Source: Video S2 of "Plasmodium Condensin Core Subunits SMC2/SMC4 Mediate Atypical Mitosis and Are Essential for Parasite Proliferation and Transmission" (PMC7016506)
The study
The authors examine where SMC2 and SMC4 are found and what they do during the life cycle of the rodent malaria parasite Plasmodium berghei. In the SMC4PTD line, the smc4 gene is placed under the ama1 promoter, which is highly active in asexual blood stages but not during sexual differentiation, to lower its expression in sexual stages.

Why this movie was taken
It is the wild-type (control) half of an ookinete motility assay, made for comparison with SMC4PTD. Ookinetes are the stage formed from zygotes after fertilization; in this study they were produced in culture. The movie is a single greyscale transmitted-light panel with no fluorescent marker shown. It has about 200 frames. The paper does not identify the other cells in the field, and frame interval, total duration and scale are not given.

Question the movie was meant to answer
Do the ookinetes move, and if so, how, as a reference for the SMC4PTD line?

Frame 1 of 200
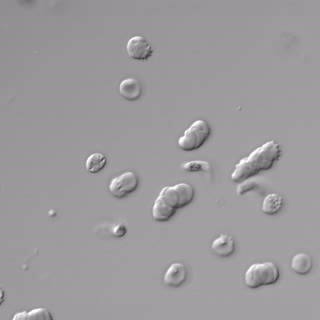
The system is the *Plasmodium berghei* ookinete, the stage that must leave the mosquito's blood meal and cross the midgut wall. It normally glides without cilia or a crawling front. In other work, apical micronemes secrete adhesins such as CTRP, and myosin A, attached to the inner membrane complex just under the plasma membrane (PMC5663884), pulls on short actin filaments coupled to those adhesins. Sweeping them rearward drives the cell forward, while subpellicular microtubules beneath the complex hold its shape. The assay asks whether wild-type ookinetes move this way, setting the baseline for parasites with reduced SMC4, a condensin subunit that acts on chromosomes and could affect motility only indirectly, through faulty development.

The clearest ookinete lies between two red-cell clumps: a slender, slightly curved body with dark granules in its middle, probably haemozoin kept from its life in the red cell. One end fades out of focus, so the body probably bends out of the focal plane. A second curved, blurred cell beside the long stack is probably another ookinete, and the small pigmented body with a faint extension may be a third, tilted. Most other cells are red cells, some stacked or crenated; the granular round ones may be infected cells or unfertilized female gametes. A single frame cannot show whether any parasite is moving.

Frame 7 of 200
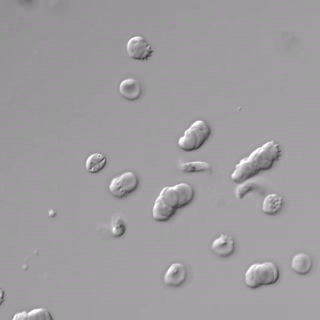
All three suspected ookinetes are now moving actively, while the neighbouring red cells hold position, so neither flow nor stage drift is carrying them. Between the clumps, the ookinete draws in the faint bent end seen earlier, while a blurred tip appears at its opposite end. Its pigment edges only slightly toward that new tip, so the cell is probably starting to thread around a bend as it rolls through the focal plane, with little net travel so far.

The small pigmented body is very probably a tilted ookinete: its faint sideways extension fades gradually as another emerges at about a right angle, while the pigmented bend stays put. A curved cell threading around a steep turn in depth would look like this, although rolling alone is not excluded. Beside the long stack, the third cell's near end comes into sharper view and begins to hook over.

Turning in three dimensions fits the left-handed helical gliding measured for ookinetes in gel, where the microtubule-supported, corkscrew-shaped body is thought to set the path as the motor pulls on surface adhesins (PMC4286792). Handedness and the motor are not visible here, and it is unclear which ends are apical.

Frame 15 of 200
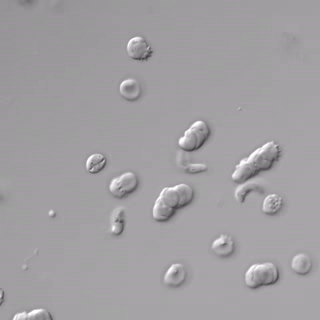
The ookinete between the clumps now seems to be advancing along a curved path as well as rolling. Its blurred end lengthens steadily toward the upper clump, at about a right angle to the rest, while its sharp arm shortens. The pigment shifts toward the bend and is then hard to see, as if cell contents were passing around the turn and out of focus. Rotation of a bent body could explain part of this, but the earlier withdrawal of the opposite end supports forward threading. The blurred end is therefore probably leading, and likely apical, since ookinetes glide apical end first.

The small pigmented cell makes a similar right-angle turn: its faint side arm disappears while the new arm lengthens and sharpens, carrying pigment away from the rounded bend. The elongated body this reveals strengthens its identification as an ookinete that is threading around a bend in depth. The cell beside the long stack hooks more tightly, bringing granules near its tip into focus, but barely travels. A strongly defocused body also appears at the field's edge by about frame 13, possibly another ookinete arriving. The red cells stay put, so the parasites are generating this movement themselves, consistent with helical gliding.

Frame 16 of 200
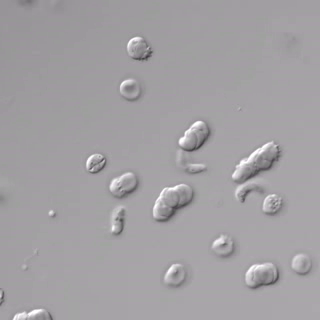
The lone pigmented ookinete continues its turn toward the focal plane, and it is the clearest mover in this single-frame step. Its upper half gains definition and its rounded lower end looks slightly narrower, so more of one continuous elongated body now lies in view. The pigment advances only slightly toward the upper, lengthening end. This small step continues the gradual transfer of the body from the bend into the new arm, so it fits slow threading combined with some roll; one frame cannot separate the two. An ookinete's pellicle, backed by microtubules, is fairly stiff, so the changing outline probably reflects orientation more than deformation.

The ookinete between the clumps changes very little: its sharp arm may be slightly shorter, too small a difference to add to the case for forward threading. The hooked cell beside the long stack essentially holds its pose. This step therefore shows no clear net progress for any cell, and is too short to indicate that either of the other two has stopped.

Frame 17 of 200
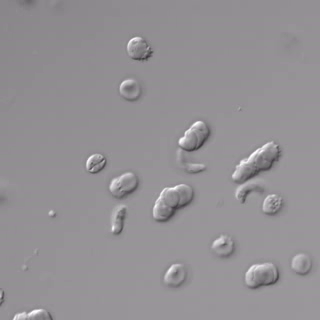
The lone ookinete keeps feeding its body into the upper arm. Its upper end leans further over and its outline is slimmer and more continuous, while its pigment moves from a mid-body cluster into the upper half, toward the end that is lengthening. The rounded lower end stays put. Pigment travelling away from a fixed bend continues the threading seen over the previous frames, and its shift toward one edge suggests that the body also rolls as it goes. Some movement of pigment inside the cell cannot be excluded. The whole field darkens evenly at this frame, which is not a change in the cells.

Between the clumps, the ookinete's pigment granule becomes harder to see in the sharp arm, while the blurred arm looks slightly better defined near the bend. The free tip hardly moves, so this step adds little evidence for forward threading in that cell. The hooked ookinete holds its pose. Neighbouring red cells remain fixed, so the turning is the parasite's own, probably from motor traction on uneven surface contacts.

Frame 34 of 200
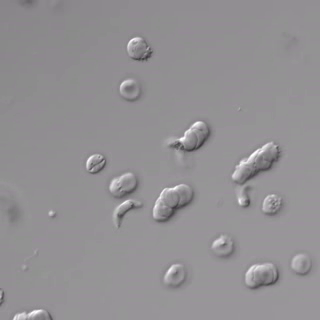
The ookinete between the clumps is now clearly gliding forward, which settles the question left open in the earlier notes. Its leading arm sharpens as it reaches the upper red-cell clump, then the tip emerges beyond the clump's edge. Pigment granules gather at the new bend while the once-sharp trailing arm shortens and fades. Rolling alone would not carry the body along its own curve like this. The clump stays put, so the parasite is probably passing around or under it, with adhesins swept rearward by myosin. The leading end is therefore very probably apical.

The lone ookinete rolls into focus as a full crescent. Its upper tip extends toward the lower clump and its tail narrows and draws up slightly, so it too advances as it rotates.

The hooked ookinete draws in its far arm gradually along the body's own curve, while its near end moves about half a red-cell width and then stays as a sharp, rounded bend. It is therefore probably threading into a steep turn in depth rather than simply swinging through focus.

The blurred body at the field's edge moves further in and lengthens, so it is very probably a fourth moving parasite.

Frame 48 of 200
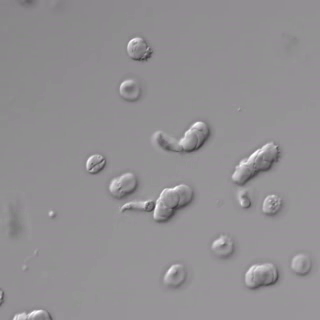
Two ookinetes are now clearly gliding. The one at the upper clump carries its body past the clump's near corner: the faint trailing arm shrinks and vanishes as the leading part lengthens away and curves, taking the pigment with it. The bend stays beside the clump while the body passes through it, as expected if traction is passed rearward along a stiff, curved cell.

The lone ookinete also makes net progress, about half a red-cell width. Its front reaches the lower clump as its tail draws up, and pigment moves to the leading end. That end then becomes a round, granule-filled profile, probably the body seen end-on as it turns steeply in depth. The clump barely moves, so the parasite may be deflected by it, or its helical path may simply turn there.

The hooked ookinete keeps drawing its remaining far arm down toward the fixed, rounded end. No new arm is visible yet, so it is either still threading into a steep turn in depth or rotating in place. The defocused body at the field's edge glides on by roughly half a red-cell width, lengthening and then narrowing, which fits a moving ookinete well out of focus.

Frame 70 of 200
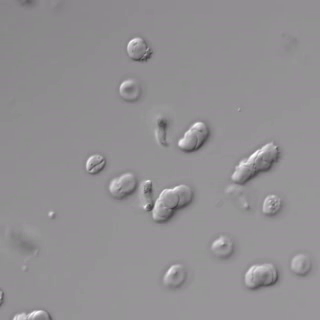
Three ookinetes are now gliding through sharp turns by threading their bodies along a bend. The one at the upper clump swings its pigmented front away into open space, then its tail slides off the red cells, shortening the visible hook as it follows. Nothing visible obstructs that turn, so the curved body and its helical path probably set it.

At the lower clump, the lone ookinete's old tail shortens and disappears while a new arm rises from the bend at about a right angle and carries the pigment forward, as it did in the first 15 frames. The bend barely moves and ends as a small round profile, probably the tail seen end-on. This supports the earlier reading of a steep turn in depth, though the clump may still help deflect it.

The hooked ookinete does much the same more slowly: from about frame 54 a defocused arm grows out of its bend toward the long stack, while the sharp rounded end shrinks to a small spot. The body is therefore probably passing through the bend rather than rotating in place. The blurred body at the field's edge also reorients and shifts, strengthening the case that it is a fourth ookinete.

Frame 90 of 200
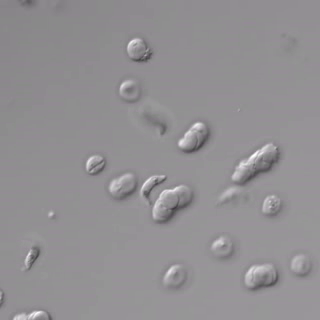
All four ookinetes are now gliding forward, each threading its body along a curve that passes in and out of the focal plane. The fourth, at the field's edge, is confirmed: its blurred body first shows a dark pigment spot at one end, then a slender granular cell comes sharply into focus and heads off at a steep angle as the blurred part fades.

By the lower clump, the lone ookinete rolls into view as a full crescent. A clear tip pushes ahead of the pigment and curves above the clump, while the round profile opens into a tapering tail, supporting its reading as a tail seen end-on. The cell leaving the upper clump sinks its front out of focus and draws its hooked tail after it by roughly half a red-cell width.

The cell beside the long stack extends its new arm as its old sharp end fades, completing the turn by threading its body out of the bend. Such repeated turns in open space fit helical gliding set by body curvature and motor traction, probably without needing obstacles.

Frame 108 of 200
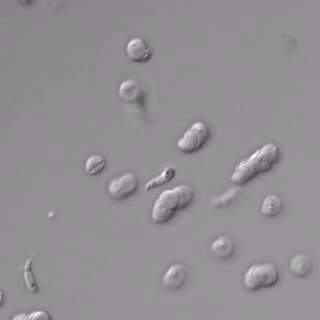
The ookinetes keep gliding on corkscrew paths, and the one near the lower clump now appears to repeat an earlier part of its turn. Its tapering tail draws up and straightens as its front advances, then the front becomes a round, granule-filled profile, as it did around frame 48. That return after roughly 60 frames suggests one helical turn. This time the front turns in open space, so the clump is probably not needed to deflect it; body curvature and motor traction would suffice.

The ookinete at the field's edge threads fully into focus as a crescent, then advances about one red-cell width. The thin, faint line that appears behind it is not its tail: a line of particles lay at this place before the parasite arrived and is uncovered as it moves off. The one that left the upper clump travels a similar distance, staying out of focus; its hooked tail follows and its dark front reaches a red cell's margin. That red cell does not move, so the parasite probably passes at another depth. Beside the long stack, the remaining ookinete straightens and its granular tip edges away, making less progress.

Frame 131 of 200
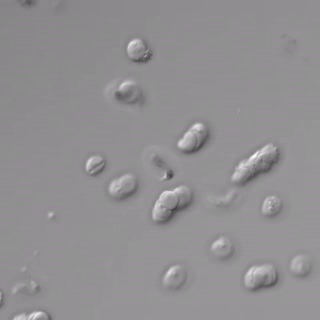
The ookinetes continue helical gliding, and the lone one by the lower clump now repeats the turn it made around frames 48 to 70. Its tapering tail steadily draws into the end-on bend, while from about frame 118 a blurred, pigmented arm emerges at roughly a right angle. The bend barely moves, so the body is threading through it. This strengthens the estimate of roughly 60 frames per helical turn and suggests a reproducible path set by body curvature and motor traction.

The ookinete at the single red cell passes across it: its tail shortens on one side, then its dark front appears on the other near the end. The red cell stays put, confirming passage at a different depth.

The ookinete near the field's edge turns sharply, its sharp body giving way to a blurred, curved arm as it leaves the older line of particles behind. Beside the long stack, the remaining ookinete makes little net progress but begins another turn: a defocused arm grows from its leading end and bends away from the rest of the body.

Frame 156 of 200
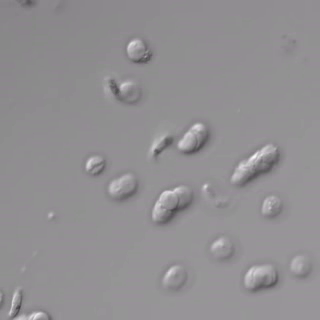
All four ookinetes complete or begin another turn, and helical gliding now gives clear net travel. The lone ookinete pulls its end-on tail away from the lower clump by about frame 143, as its pigmented front curves round toward the upper clump. Its body then comes into focus there and advances more slowly. A similar roll into view occurred near frame 90, which fits the estimate of roughly 60 frames per turn.

The ookinete crossing the single red cell draws its tail through and lies mostly beyond the cell, which is still undisturbed. At the field's edge, the blurred arm shortens as a slim, granular body threads around the bend and heads toward the neighbouring red cells. The cell beside the long stack carries its turn through: the defocused arm begun earlier swings toward the lower clump and lengthens, its tip coming into focus from about frame 150 while its old end fades. Its slower net progress therefore reflects tight turning in depth, not a loss of motility.

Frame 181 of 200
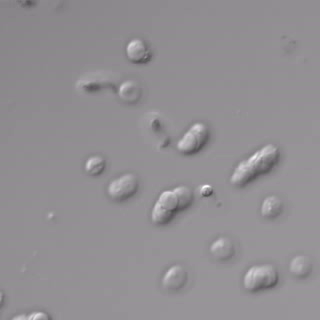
All three ookinetes that stay in view are still gliding, and the lone one near the upper clump makes its right-angle turn for a fourth time. From about frame 164 a blurred arm rises from its bend, pigment follows into it by frame 177, and the old tail shrinks to a small hook. New arms also rose near frames 2, 53 and 118, so a turn takes about 45–65 frames. The path has shifted forward each time, so this is a travelling corkscrew, probably set by fixed body curvature and steady motor traction.

The ookinete leaving the single red cell moves its front on by about one and a half red-cell widths, its thin tail trailing at the still undisturbed cell. By the lower clump, the cell from beside the long stack gathers its granules into a sharp round profile as its trailing part fades, so it is probably now upright, seen end-on. The dot left where its body had lain is an older particle that was there before the parasite passed over it. The edge ookinete, still moving, slides out of view by about frame 179.

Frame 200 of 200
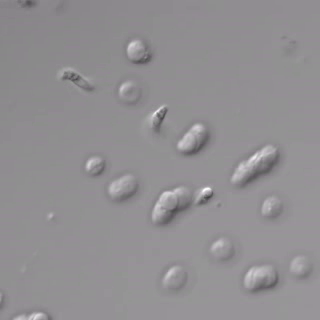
The three ookinetes still in view keep gliding to the end of the movie. The one leaving the single red cell pulls its blurred tail clear by about frame 194. Its pigmented front comes up into focus at an angle to the old path, leaving a slim, granular body about one red-cell width from that undisturbed cell.

The lone ookinete loses its old tail hook by about frame 190, then its pigmented front sharpens and pushes out a clear tip in a new direction. Similar rolls into view near frames 23, 90 and 143–156 agree with about 45–65 frames per turn. By the lower clump, the upright ookinete tips over from about frame 187, granules moving into an arm toward the clump; the nearby particle stays behind.

These parasites therefore travel by repeated helical turns, probably from steady actin–myosin traction on curved bodies. In gel, ookinetes lacking the pellicle protein IMC1h lose the twisted shape and move along broadly straight paths (PMC4286792), which supports body shape as the source of the turns. The movie gives a motile baseline for SMC4PTD if this is indeed the wild-type movie.

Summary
Ookinetes cross the mosquito midgut by gliding. In other work, myosin A pulls on actin coupled to secreted adhesins, and microtubules keep the curved body stiff. Here, the ookinete between the clumps and the lone one already thread around right-angle bends within the first 15–20 frames, rolling as they go. By frame 34 the first is clearly gliding. The lone one has net travel by frame 48. The one at the field's edge enters by about frame 13, and the one beside the long stack threads out of a slow, tight turn from about frame 54. Each passes in and out of focus, as a corkscrew path would require. The lone ookinete makes its right-angle turn four times, beginning near frames 2, 53, 118 and 164, about 45–65 frames per turn, moving on by roughly one and a half to two red-cell widths each time. The first ookinete crosses a single red cell around frame 131. From frame 1 to 200 it ends about six to seven red-cell widths from its start, the lone one five to six and the one from the long stack about two. The edge ookinete leaves by about frame 179. Red cells barely shift, so the parasites move themselves.

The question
Yes: all four ookinetes move, by forward gliding combined with rotation. The movie answers this clearly. Frames 1–48 show threading along the body's curve, frames 48–181 the repeated turns, and frames 1, 70, 131 and 200 the net travel. A helical path is strongly supported but inferred from focus changes, since only one plane is recorded; handedness cannot be read. The motor and adhesins are not visible. Absolute speed is unavailable without scale or frame interval. As a baseline for SMC4PTD the answer is partial. The companion movie, presumably the mutant, shows a single ookinete that also glides across the field around repeated bends, so motility is not abolished there; one cell cannot show whether it is altered. The frames do not confirm either movie's identity.

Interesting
1. Progress varies between cells. The cell beside the long stack keeps turning but travels least: its new arms appear near frame 54 and between about frames 120 and 131, so its turns look slower and tighter. Uneven adhesion, shape or a path mostly in depth could explain this. The difference is clear in projection, the cause a guess. Track many ookinetes in 3D and image surface contacts by interference reflection or traction microscopy.

2. The lone ookinete's turn recurs, suggesting that body curvature sets the path. This is moderately sure, from one cell over about three full turns. In gel, wild-type ookinetes follow left-handed helices with a period near 1.6 min and pitch near 13 µm, and parasites lacking IMC1h, which lose the twisted shape, go broadly straight (PMC4286792). Measuring curvature, pitch and handedness in 3D in SMC4PTD would show whether its ookinetes keep a normal shape and path.

3. A thin line of particles near the edge ookinete's path is present from frame 1, before that cell arrives, and stays in place after it leaves. That ookinete therefore did not shed it during its visible passage. It could be an older gliding trail or just debris; confidence is low. Stain for CTRP or other shed surface proteins, and compare with motor-blocked parasites.

